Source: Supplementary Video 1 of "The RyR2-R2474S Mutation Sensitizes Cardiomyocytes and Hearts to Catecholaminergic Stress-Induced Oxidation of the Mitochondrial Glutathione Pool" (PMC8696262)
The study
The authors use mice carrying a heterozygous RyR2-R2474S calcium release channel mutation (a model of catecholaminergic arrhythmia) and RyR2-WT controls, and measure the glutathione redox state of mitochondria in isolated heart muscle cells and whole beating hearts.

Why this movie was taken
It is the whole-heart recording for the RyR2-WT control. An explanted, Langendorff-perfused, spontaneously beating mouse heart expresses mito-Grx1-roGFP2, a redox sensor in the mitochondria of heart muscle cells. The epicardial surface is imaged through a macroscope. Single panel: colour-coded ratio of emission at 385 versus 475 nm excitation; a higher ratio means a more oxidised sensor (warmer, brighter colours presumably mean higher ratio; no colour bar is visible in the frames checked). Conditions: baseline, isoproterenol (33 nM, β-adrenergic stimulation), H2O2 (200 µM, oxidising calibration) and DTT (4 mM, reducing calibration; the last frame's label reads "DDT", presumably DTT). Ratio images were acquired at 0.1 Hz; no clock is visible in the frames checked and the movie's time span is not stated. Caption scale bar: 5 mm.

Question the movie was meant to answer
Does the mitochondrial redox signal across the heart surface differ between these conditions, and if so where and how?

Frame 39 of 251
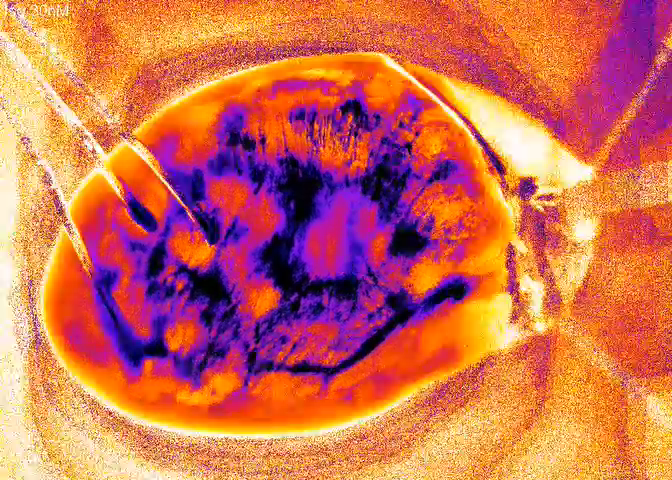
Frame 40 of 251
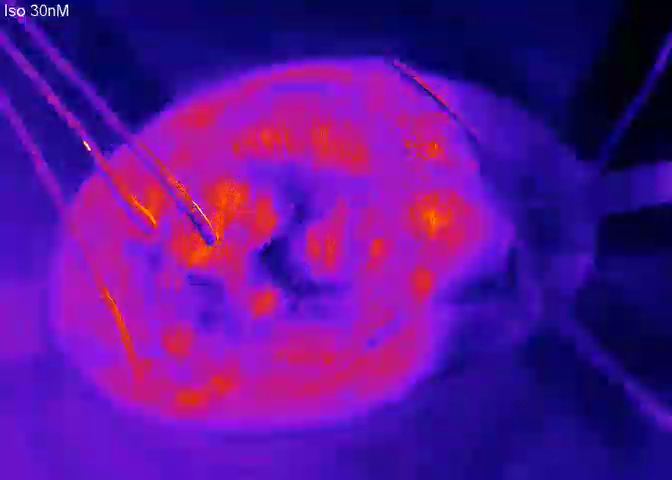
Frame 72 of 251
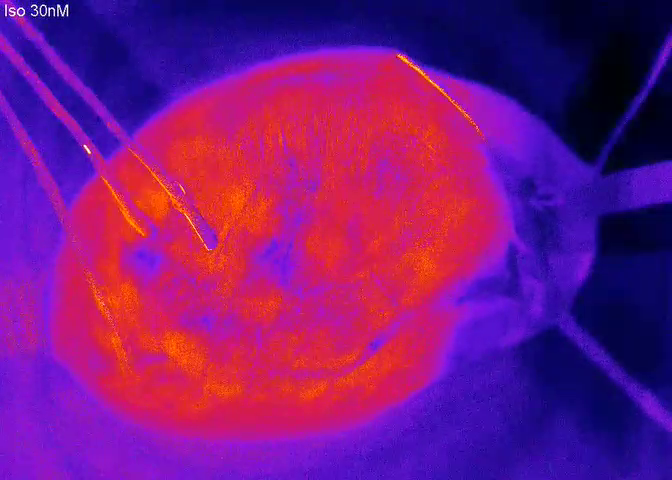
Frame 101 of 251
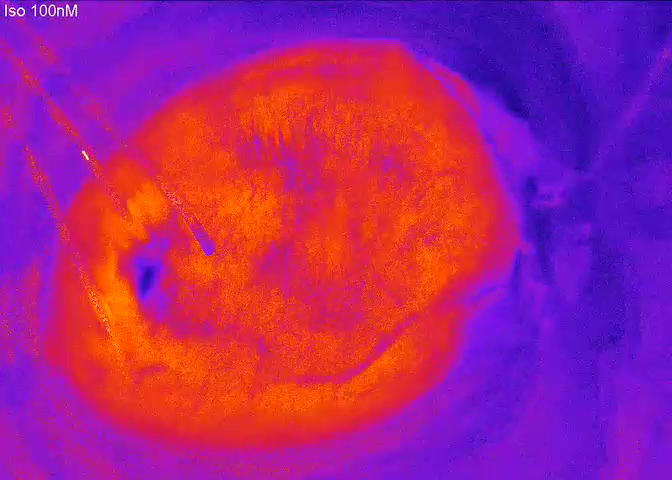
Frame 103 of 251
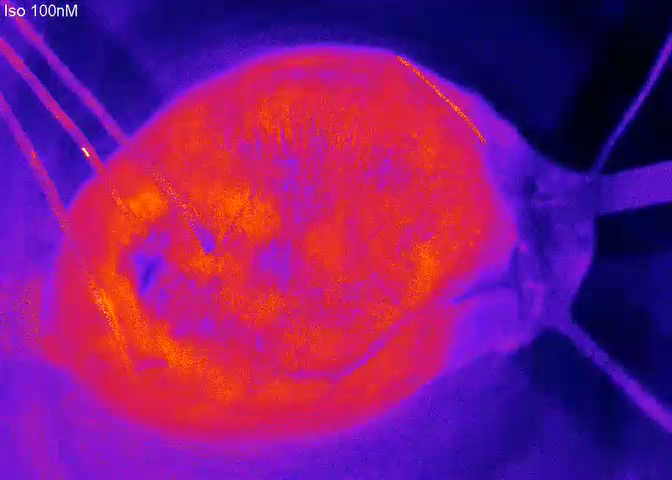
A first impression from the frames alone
Responses follow their labels by about 12 frames, except DTT, which takes about twice as long. Seen: the 30 nM isoproterenol label appears at frame 37 and the rise starts near 49. The H2O2 label appears at 133 and oxidation quickens near 145. After the 100 nM label at 85, the atrial outline and the apical spot change between 93 and 101. The DTT label appears at 169, but the plateau lasts until about 194. Inference: a shared lag of about 12 frames looks like perfusion dead time. That strengthens the case that the isoproterenol rise is drug-driven, and it means H2O2 oxidises with little extra delay once it arrives, so exhausted antioxidant capacity is not needed to explain that lag. The extra DTT delay is then the biological part: lower coronary flow after oxidant injury, DTT consumed by residual peroxide, or slow thiol exchange.

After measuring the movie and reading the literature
Late DTT response: plotted in paper, cause unknown
In one perfused mouse heart the redox signal turns about 11-12 frames after the isoproterenol and H2O2 labels but about 28 frames after the DTT label; the paper already plots this delay, its cause is untested, and the video captioned wild-type looks like the heart shown as mutant in Figure 9.

No test that could identify a cause was possible: there are no logged switch times, dye measurements, flow records or DTT-only hearts. What follows concerns timing in two hearts.

A new solution reaches a perfused heart some time after the switch. The first reader saw about 12 frames between label and response, except for DTT, and suggested the extra wait was biological.

In Video 1 the labels change at frames 37, 85, 133 and 169. Over 20 fitting windows the ventricle turns 11.9 frames after isoproterenol, 10.75 after H2O2 and 28.5 after DTT. Isoproterenol onsets in some regions are unstable, and the 100 nM label gives no usable ventricular step. The common lag therefore rests on two of three events in one heart.

The paper already plots it. Figure 9C's bars give about 5, 5 and 10 minutes, and matching them to frames gives about 25 seconds per frame, not the 10 implied by 0.1 Hz. The passages read do not discuss the delay.

Video 2 gives mixed evidence. H2O2 acts 10 frames before its label, so that label cannot mark the switch, and DTT acts only 12 frames after its own. Against my first reading, however, the interval between H2O2 and DTT responses exceeds the label interval in both movies, by 18 and 22 frames. A uniform label shift cannot do that; one misplaced H2O2 label could. Figure 9C's shared bars give a smaller excess.

Slow sensor chemistry is unlikely: one isolated cell still in H2O2 begins reducing about 20 seconds after DTT. Ordinary late delivery fits somewhat better than rivals (about 35%), but nothing shows why DTT would travel more slowly than H2O2. Misplaced annotation (25%) and reduced flow after injury (20%) remain open. A larger outline and surface foam do not measure flow, and the outline shrinks again before DTT acts. Saturation may hide a little of Video 1's response, but the other heart is still rising beforehand.

One side result matters for users of these files. Video 1, captioned wild-type, looks like the mutant heart of Figure 9A and follows the mutant curve; Video 2, captioned mutant, matches the wild-type heart of Figure 9B. Captions and figure disagree for two of two videos. The match is by eye and cannot show which is wrong. If the figure is right, the isoproterenol rise here is the paper's reported mutant response.

Verdict: a real label-to-response delay, already in the source figure; mechanism undetermined. The nearest outside paper opened, PMC6460052, uses the same sensor in cultured cells; searches found no such delay described in hearts.

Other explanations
Shares are judgements for the main cause, summing with the best explanation (35%) to 100%.
1. Annotation error, 25%. For: 1 of 2 H2O2 labels follows its response. Against: Video 1 labels agree with Figure 9C bars, though both may come from the same notes; and a constant shift cannot explain the interval excess.
2. Lower coronary flow after oxidant injury, 20%. For: bright heart outline grows from 0.487 of the frame at 145 to 0.572 at 157 (threshold-based, partly brightness), and foam is seen on the surface. Against: neither measures flow; the outline falls to 0.511 by frame 193, before DTT acts. Untested.
3. Sensor saturation hiding early reduction, 10%. For: Video 1's plateau is flat, 150 to 146-148. Against: the other heart is still rising before its fall, and the cell in Figure 8A leaves a flat plateau in about 20 s.
4. DTT used up by peroxide in tissue, 7%. Against: 4 mM DTT versus 200 uM H2O2 and prompt reduction in the cell with both present.
5. Slow thiol exchange, 3%. Against; cultured cells also respond within minutes.
Genotype difference: not testable, one heart each.

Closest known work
PMC8696262 (opened, source): Figure 9C is the same recording with the same lags; Figure 8A is the single-cell DTT response. What is left as new is only the measured frame lags, the Video 2 label inconsistency and the video-figure mismatch, not a biological finding.
PMC6460052 (passages opened): nearest outside paper; cytosolic and mitochondrial Grx1-roGFP2 in human stem cells, H2O2 or DTT added at 30 s and images at 150 s. Same sensor and reagents; no perfused heart, and DTT there is a separate stimulation.
PMC11022108 (passages opened): reconstituted plant thiol network with two-phase oxidation at high H2O2; no heart, no DTT delay.
Searches returned no paper describing a post-H2O2 DTT delay in a heart; other hits were seen as abstracts only.

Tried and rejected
Matplotlib colour maps and an approximate ImageJ Fire table left large residuals; replaced by movie-derived tables. Wide-window 4-SD and 10% thresholds fired early on drift, and wide-window iso hinges gave 42.5-50; replaced by tight windows and checked over 20 window choices. Iso 100 nM as a third ventricular event: rejected, single-frame rescaling spikes. Video 2 iso: no consistent step. Video 2 bump at 211-215 (87 to about 103) precedes the main H2O2 rise by about 20 frames and was not used as the onset; if it were the true H2O2 arrival, the Video 2 interval would be longer still. Claim dropped since the first draft: that Video 2 simply fails to repeat the DTT delay.

